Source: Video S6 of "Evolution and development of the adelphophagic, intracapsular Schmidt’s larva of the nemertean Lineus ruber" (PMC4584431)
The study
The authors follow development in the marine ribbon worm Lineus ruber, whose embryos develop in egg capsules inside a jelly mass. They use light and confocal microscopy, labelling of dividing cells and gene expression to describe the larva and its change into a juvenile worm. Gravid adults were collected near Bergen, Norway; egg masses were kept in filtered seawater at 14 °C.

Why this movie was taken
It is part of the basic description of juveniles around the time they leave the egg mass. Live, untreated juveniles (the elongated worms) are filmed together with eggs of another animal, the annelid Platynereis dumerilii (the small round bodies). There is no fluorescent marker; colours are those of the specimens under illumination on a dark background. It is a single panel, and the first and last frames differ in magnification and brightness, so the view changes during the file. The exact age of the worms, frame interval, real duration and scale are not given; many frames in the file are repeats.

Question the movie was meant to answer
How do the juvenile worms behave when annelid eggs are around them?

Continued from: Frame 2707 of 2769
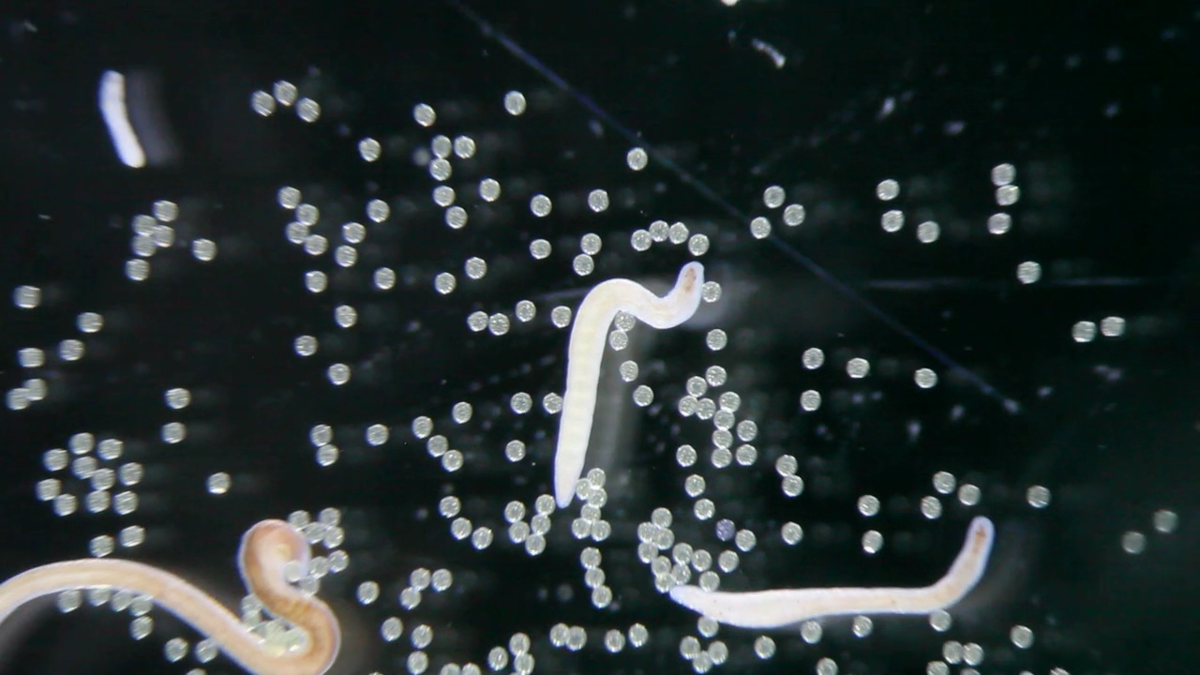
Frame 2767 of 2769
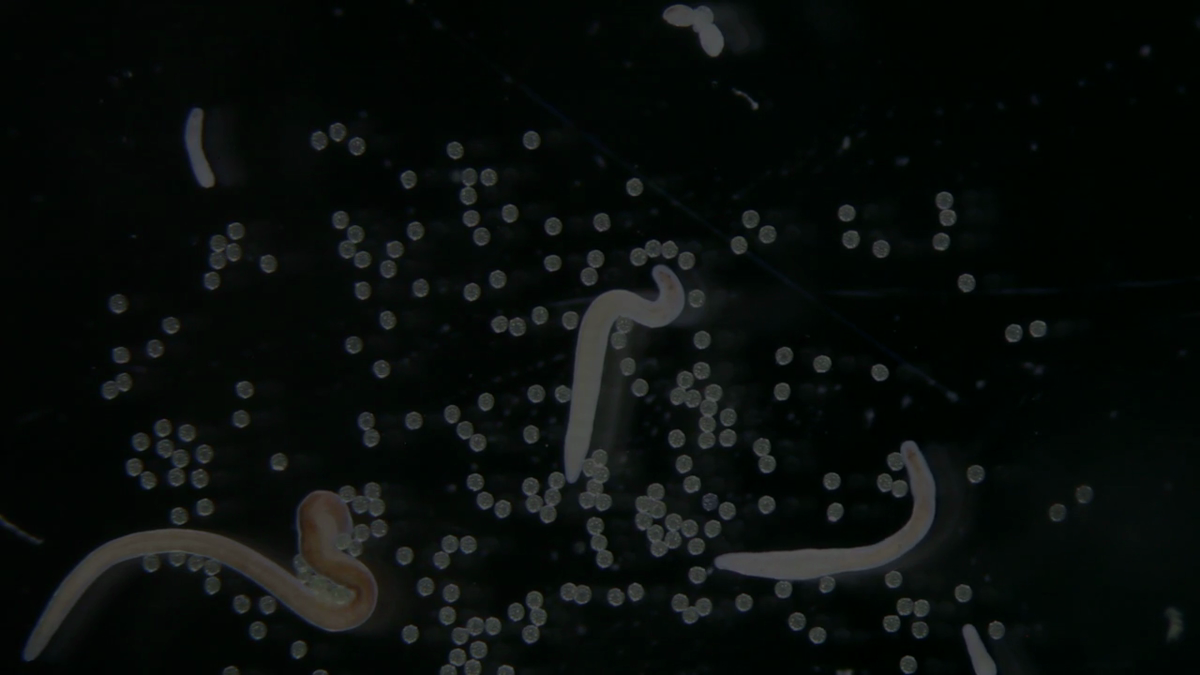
The worms keep searching and sorting through eggs as the film fades out, and none visibly catches or swallows one. The central juvenile carries its sweep into a tight hook, snout curled back below the short egg chain, probably by sustained longitudinal muscle contraction on the inner side. No egg is visible in the hollow, so a hooked head alone is not evidence of feeding, which supports the searching-sweep reading.

The pale worm that had been raising its head where no egg lay now bends onto a three-egg group, gradually reaching its edge. One egg ends about a diameter from its former place relative to its partners, probably pushed by the head. That raised head now looks like searching rather than indifference to the eggs.

The larger, browner worm keeps its curl, and its head shifts slightly over the egg at its inner edge. That egg is briefly partly hidden but is still visible as a whole disc at the end, so it is handled without being taken in. Several other eggs lie trapped in a bend further back along its trunk, probably too far from the mouth to be feeding.

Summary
Juvenile *Lineus ruber* act as predators of whole eggs. Their heads search and sample, a bend or the proboscis secures an egg, and a stretchable mouth behind the head tip takes it in. Real times are unknown, so I give frame numbers. In the first shot the head probes an egg and stays against it (1-145), curls around it (277-283) and engulfs it before the dissolve around 559. A closer view of the same egg field shows four more engulfments: one egg by 907, another by 1219, and two gathered eggs in succession by 1537, the one further back first. Each becomes a bulge under thin tissue, and its yolk tint moves back to join a growing row of patches in the trunk. Later the proboscis everts and pulls an egg back (by 1717), and that egg is swallowed before 2149. A second strike before 2149, probably by the same animal, leads to engulfment by 2497, and the tinted disc then shifts rearward (2605). Longitudinal muscles probably drive the bending and shortening, while lip and foregut muscles and cilia probably move the meals inward. Several worms finally search or push eggs without visible capture (2671-2767). Shared egg arrangements link the two wrapping shots and the two strike shots, but not one set to the other.

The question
The juveniles approach the annelid eggs, touch them with the head and eat some whole. The movie answers this clearly as a description. Engulfment is best shown at 559-1537 and 1825-2149, and the sequence from strike to swallow at about 2149-2605. Capture takes two forms: wrapping with the head, without a visible proboscis, and a proboscis strike followed by transfer to the mouth. Contact does not always lead to feeding (2707), a hooked head can be empty (2767), and an egg in a curl can stay outside (2767). The movie only partly answers how typical this is: edited shots, unknown ages and no egg-free or alternative-food control leave feeding rate, preference and cues unresolved.

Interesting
1. The proboscis appears optional. Wrapped eggs were swallowed without it (277-1537), whereas two strikes each followed snout contact (1717, 2149). In this species the proboscis is known for catching prey and is already present in juveniles (PMC9835746); in a relative, *Lineus sanguineus*, it helps immobilise moving polychaetes (PMC6410017). Eggs cannot flee, so it may be dispensable for them. Egg position, hunger or individual habit could also decide, since the two methods appear in different egg fields. I am fairly sure both routes occur, but unsure why. Test by filming identified worms continuously with eggs presented at set distances and angles, after fasting or feeding.

2. The captured egg moves from snout to mouth after the proboscis is no longer visible (1825, 2497). Mucus, cilia or an unseen proboscis thread could carry it. The transfer is fairly certain; the mechanism is a guess. Test with high-speed side views, tracer particles and mucus staining.

3. One juvenile takes successive eggs almost without pause, and their yolk tints stay separate at first, then crowd into a nearly continuous row (559-1537). The foregut may therefore queue whole eggs before breaking them down, and gut filling may set when feeding stops. The row is well supported, the queue's role is a guess. Test with dyed eggs given one at a time, following each patch until it disperses and recording when the worm ignores further eggs.

